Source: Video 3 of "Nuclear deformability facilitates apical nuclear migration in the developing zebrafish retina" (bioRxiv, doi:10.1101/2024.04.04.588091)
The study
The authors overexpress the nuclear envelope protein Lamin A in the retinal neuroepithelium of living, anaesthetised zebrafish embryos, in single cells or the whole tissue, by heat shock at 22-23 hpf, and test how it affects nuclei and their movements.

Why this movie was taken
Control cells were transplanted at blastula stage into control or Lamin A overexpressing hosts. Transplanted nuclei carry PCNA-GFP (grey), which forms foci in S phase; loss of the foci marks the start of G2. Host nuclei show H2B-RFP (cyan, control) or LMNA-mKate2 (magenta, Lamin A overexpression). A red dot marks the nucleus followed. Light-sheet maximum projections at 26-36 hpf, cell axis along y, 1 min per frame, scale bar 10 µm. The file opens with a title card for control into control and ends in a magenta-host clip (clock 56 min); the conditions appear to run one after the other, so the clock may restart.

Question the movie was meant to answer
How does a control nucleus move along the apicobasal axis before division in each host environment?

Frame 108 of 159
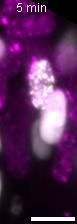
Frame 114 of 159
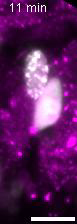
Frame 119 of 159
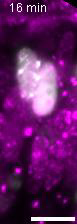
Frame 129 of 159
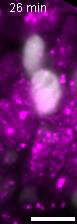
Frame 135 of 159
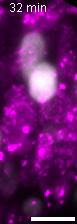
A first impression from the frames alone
Neighbouring donors leave S phase about 24 min apart but break down their envelopes within about 2 min. Seen: the followed nucleus has lost its PCNA foci by 1 min and the companion by about 25-26 min, yet PCNA spreads through the cells at 48-49 and 50-51 min. Known: G2 length varies between cells, and mitotic entry is usually treated as cell-autonomous. Inference: contact, shared mechanical load or local CDK1-related signalling could align mitotic entry between neighbours. The two nuclei lay side by side, level along the apicobasal axis, for the preceding 4-6 min. Coincidence in a single pair is a serious alternative.

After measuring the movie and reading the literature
Two touching cells enter division nearly together
In one pair of touching transplanted eye cells, the two finished copying their DNA about 24 minutes apart yet began dividing about 2 minutes apart, which one pair cannot separate from chance or shared ancestry.

The tests this claim needs were not possible: many touching pairs against distant pairs matched for S-exit offset, known lineage, 3D contact and a CDK1 sensor. What follows rests on one pair.

Retinal progenitors move their nuclei apically in G2 and then break down the nuclear envelope. The movie follows one control donor nucleus in a Lamin A-overexpressing host, with a second donor nucleus touching it in projection.

What is seen. The followed nucleus has foci only in the held S-phase frame and is smooth from 1 min. The companion is full of large foci to about 16-19 min, keeps a few to 23-24 min and has none at 25 min. Dimming makes the exact minute uncertain, and the focus index rises again after 30 min, probably from nuclear edges. PCNA floods the followed cell between 48 and 49 min and the companion between 50 and 51 min. The S-exit offset is about 24 min, the breakdown offset about 2 min, and G2 about 48 and 26 min. The observation stands, but 'level' does not: the centres stay about 3.5 um apart along the axis at 44-47 min.

What it may mean. Control nuclei in this host have long, variable G2 (70.9 +/- 37.6 min; Fig S5E); control G2 is 28.6 +/- 9.1 min. Both cells fit these ranges. Against pure chance, hand-read Fig S5E values put so close a breakdown at only 3-5%, or about 20% if the companion's G2 were control-like. For one pair noticed afterwards, this is weak evidence.

Other movies: 0 of 5 repeat it. Only Video 2's control pair has both S exits in view; its companion is intact 2-3 min after its neighbour, but only 14-18 min into G2, so not yet due. In Video 5, two touching neighbours stay interphase for about 12 min, and in Video 4 the neighbour is nuclear one minute later, phases unknown. These are weak negatives.

Kinship is a plain alternative: sister progenitors here have highly correlated division times (PMC3485567), though the 24-min S-exit difference would need G2 to compensate. Shared apical access fits the paper's non-cell-autonomous delay, but neighbour speeds are uncorrelated in this tissue (PMC7538155), and the companion waits near the apical side from about 23 min.

Fig 4C prints this sequence but ends with the companion intact; text searches found no neighbour timing. The timing is real in this pair, coupling is unproven, and chance with or without kinship is most likely.

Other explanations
1. Sister cells with correlated cycles. For: sister progenitors in this retina have highly correlated division times (PMC3485567 Fig 5F). Against: S exits differ by about 24 min, so G2 would have to compensate; birth is not filmed. Included in the 25% above.
2. Shared load or apical access releases both. For: host-dependent, non-cell-autonomous delay between apical arrival and breakdown; the followed nucleus sits below the companion and rises after about 30 min. Against: the companion lies nearest the apical side from about 23 min but waits until 50 min; neighbour nuclear speeds in this tissue are uncorrelated (PMC7538155). About 10%.
3. Contact or CDK1-type signalling. For: the 2-min interval only. Against: no reporter; neighbours in Videos 2 and 5 do not follow, though readiness is unknown or not yet due. About 5%.
4. Mis-timed S exit of the companion (depth, projection). For: dimming at 18-24 min and the later index rise. Against: foci are plain at 16-19 min and visible to 23-24 min, so the offset shrinks by a few minutes at most. About 5%.

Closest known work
Nearest: PMC3485567 (opened): zebrafish retinal sister progenitors show highly correlated cell-cycle times; its model assumes a difference of about 1 h between sisters. Same tissue and kind of synchrony; lineage is known there, and S exit, G2 and contact are not compared in the passages read. Left as new: one touching pair with staggered S exit and near-simultaneous breakdown, lineage unknown. PMC7538155 (opened): nuclear speeds in zebrafish retina show no correlation with nearest neighbours; mitotic timing not tested in the passages read. PMC7342018 (abstract opening only): tissue mechanics and mitotic nuclear dynamics in fly wing disc. PMC10978034 (abstract opening only): review of mechanics at G2-M. Six searches plus a check found no report of contact-aligned mitotic entry in neuroepithelium; the search covers open titles and abstracts only.

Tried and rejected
Automatic detection of the red dot found none. Threshold segmentation merged the two nuclei, so hand-seeded ROIs and a two-component split were used; the focus index proved unspecific after 30 min. Video 1 was considered as a whole-tissue test of mitotic clustering, but it has no S-exit marker and mitotic figures were hard to follow at the sampled times, so no count was made. The control clip of Video 3 was rejected as a negative control: its companion has no foci at first and looks textured later, so it is probably in G1 (inference). Video 4's control clip shows the same cells and is not independent.

